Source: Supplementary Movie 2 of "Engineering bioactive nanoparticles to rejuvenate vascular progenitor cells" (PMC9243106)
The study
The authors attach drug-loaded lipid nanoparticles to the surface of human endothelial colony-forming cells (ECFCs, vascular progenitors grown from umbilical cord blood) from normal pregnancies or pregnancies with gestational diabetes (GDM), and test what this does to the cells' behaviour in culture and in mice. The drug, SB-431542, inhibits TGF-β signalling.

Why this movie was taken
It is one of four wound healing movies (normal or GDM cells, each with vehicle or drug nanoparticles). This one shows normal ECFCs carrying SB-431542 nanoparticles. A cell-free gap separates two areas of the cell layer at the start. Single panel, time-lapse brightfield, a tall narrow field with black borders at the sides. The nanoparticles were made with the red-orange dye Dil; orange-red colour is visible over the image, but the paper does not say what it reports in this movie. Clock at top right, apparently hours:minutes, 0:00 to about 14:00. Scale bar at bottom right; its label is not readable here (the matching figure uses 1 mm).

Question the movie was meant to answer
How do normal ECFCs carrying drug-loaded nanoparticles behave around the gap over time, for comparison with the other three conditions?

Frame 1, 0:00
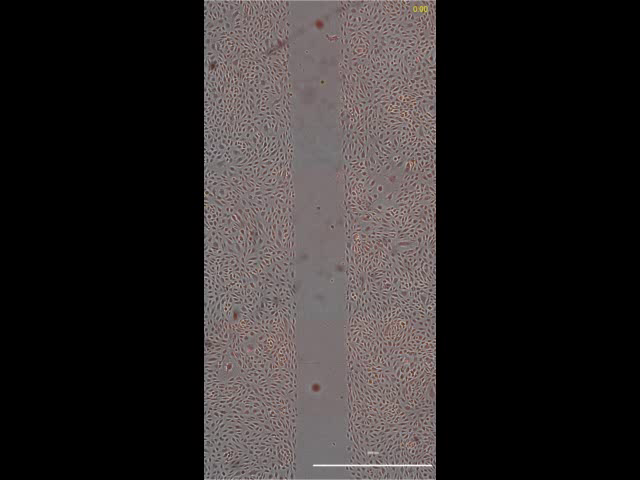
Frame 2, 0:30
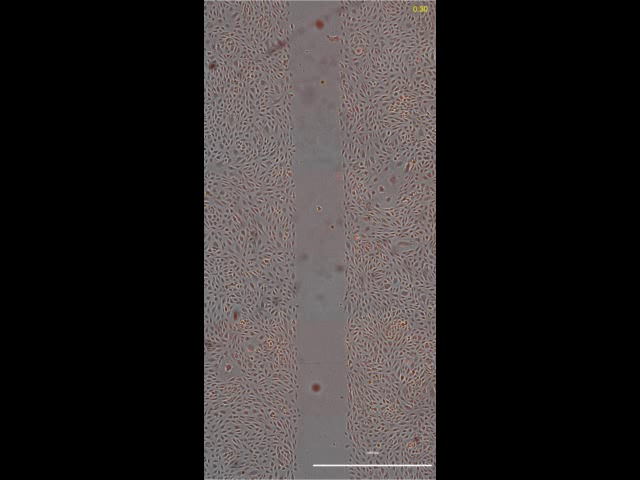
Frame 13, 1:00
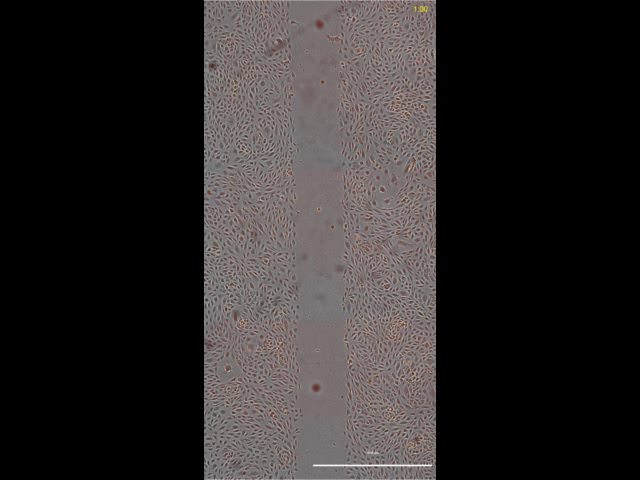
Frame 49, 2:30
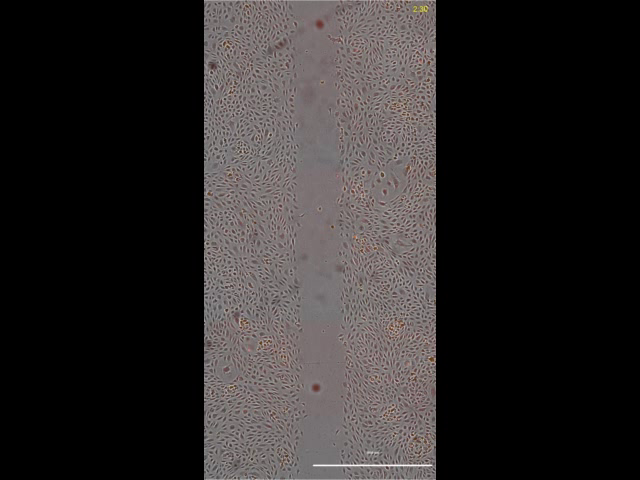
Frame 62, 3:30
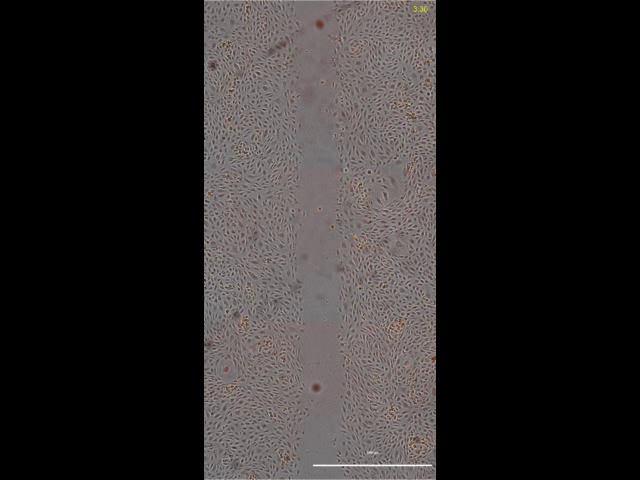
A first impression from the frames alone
The first bridges coincide with background bands that already existed at 0:00. Seen: at 0:00, before any cell entered, the strip already shows alternating neutral and tinted background bands. The upper waist (8:00-9:00), the middle crossing (by 10:00) and the early-filled lower end lie roughly in the neutral bands. The stretches that look open longest lie largely in the tinted bands. Inference: the apparent bridge-by-bridge closure described in notes 7-9 may partly reflect where thin, low-contrast cells survive uneven illumination, tile processing or video compression. A real cause is also possible, such as a substrate or coating difference along the strip. This matters because local bridging is a main claim of the notes, and the bands could also bias gap-area measurements in all four conditions. Only three sites are involved, so chance is possible.

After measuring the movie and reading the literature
Camera-tile shading bands; weak link to first bridges
The grey and pink bands along the wound recur in all four films and are probably image-tile shading; the first bridges lean weakly towards the grey bands, but the link fails a stricter test and its cause, chance or imaging, is not settled.

The test that would settle this, raw single tiles or a nuclear stain, cannot be run from these videos. What can be measured separates a firm result from a weak one.

Firm: the bands belong to the imaging. In 4 of 4 wound movies the background tint steps up at rows 164-170 and at 319, and the pattern lies over the cells as well as the empty strip. I infer uncorrected shading of a stitched column of tiles; the Methods name the automated microscope but describe neither stitching nor correction. Bands in the coating would not fall on the same pixel rows in four fields.

Weak: cells seem to bridge first in the neutral bands. In Movie 2 the upper waist and the lower end fit, the middle crossing barely does and later lags a tinted stretch, and the tinted rows 70-110 are as closed as the neutral ones. When I took the earliest-closing tenth of rows, they leaned towards neutral background in Movie 2 (shift p 0.05-0.10), in Movie 3 (0.02-0.27), less in Movie 1 (0.20-0.50) and inconsistently in Movie 4 (0.27-0.70). Pooled p ranges from 0.010 to 0.155 with threshold and method. A stricter comparison inside each tile is positive in only 6-9 of 12 tiles and never below p 0.11, but it would miss effects of 3-6 pixels. With about three bands per movie and a pattern picked because it was seen, chance remains my first choice, at about 60%.

An imaging contribution, as the reader proposed, is the main rival, about 33%. Cell texture is 6-13% weaker in tinted rows in three movies, though under 1% of covered pixels are misread as open. Thin cells at the front are untested. The bridging cells themselves are visible in the green channel alone, so local bridging is not invented by tint.

One visual trap: tint in open strip pixels stays nearly flat until frame 191, then falls within two frames in 4 of 4 movies. In Movies 2 and 1, but not 3 and 4, open areas are therefore pinker than filled ones in late frames. Encoder hold is the likely cause but is inferred.

The paper shows grey stills and whole-gap confluence only. Colour shading in mosaics and the background sensitivity of wound assays are already in print. Verdict: bands are an ordinary imaging artefact; their effect on closure sites is small at most and unproven.

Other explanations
Imaging bias (thin cells less detectable in tinted bands, the reader's proposal): about 33% for some contribution. For: confluent texture is 6-13% weaker in high-tint rows in 3 of 4 movies (ratio 0.87-0.94), little changed in Movie 2 (0.94-1.02); first-bridge lean. Against: at most 0.8% of covered pixels are misread as open, so a monolayer is not hidden, though thin front cells are untested.

Codec hides entering cells until refresh: timing blur seen (Movie 2 frame 181 to 182, open area 1787 to 1249 px; but 2788 to 2893 at 161 to 162), blocky patches at gap edges. As cause of the band match: about 3%.

Light dose or tile overlap changes migration: about 3%, untestable here.

Substrate or coating bands: about 1%; would have to fall on the same pixel rows in four fields and also tint the cell layer.

Starting gap width: no support in Movie 2 tile 1, where apparent width is smaller in tinted rows (29.7 v 38.6 px), though debris contaminates it.

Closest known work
Nearest: PMC6011154 (opened, passages): colour vignetting in stitched microscope mosaics leaves discontinuities and harms quantification; same artefact class, no wound assay. PMC5472168 (opened, passages): BaSiC corrects tile shading and background drift; no gap-closure analysis. PMC8170781 (opened, passages): usual wound-healing analyses are error-prone with heterogeneous background brightness; same concern, no tile bands compared with bridge sites. PMC8064576 (opened, passages): wound-edge endothelial cells advance at different speeds with lamellipodia; supports ordinary local variation. PMC9243106 (source, opened). PMC11990085 (opening only): grid-like vignetting. Left as new: only the description of these bands in these four movies and an unproven lean of bridges towards them.

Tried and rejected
My first draft said the match was absent in GDM movies; rejected, because a check (Movie 3) and the first-bridge test (Movie 3 percentile 0.25-0.39) go the other way. It also said normal movies lean in 6 of 6 tiles; that held at thresholds 4 and (main script) frame 161 but not at 3 (5 of 6) and was found after looking. I also stated held tint as general; it separates open from filled pixels in 2 of 4 movies only. Cumulative open width against tint: no effect (pooled p 0.46-0.83). Advance against tint: pooled p 0 at thresholds 3-4, 0.09 at 6, driven by Movies 2 and 1. Bridge listing without masks was contaminated by debris. Positive control: injected band effects of 3, 6, 9, 12 px detected by the tile test in 0, 15, 65 and 87% of runs. First script failed on an import.

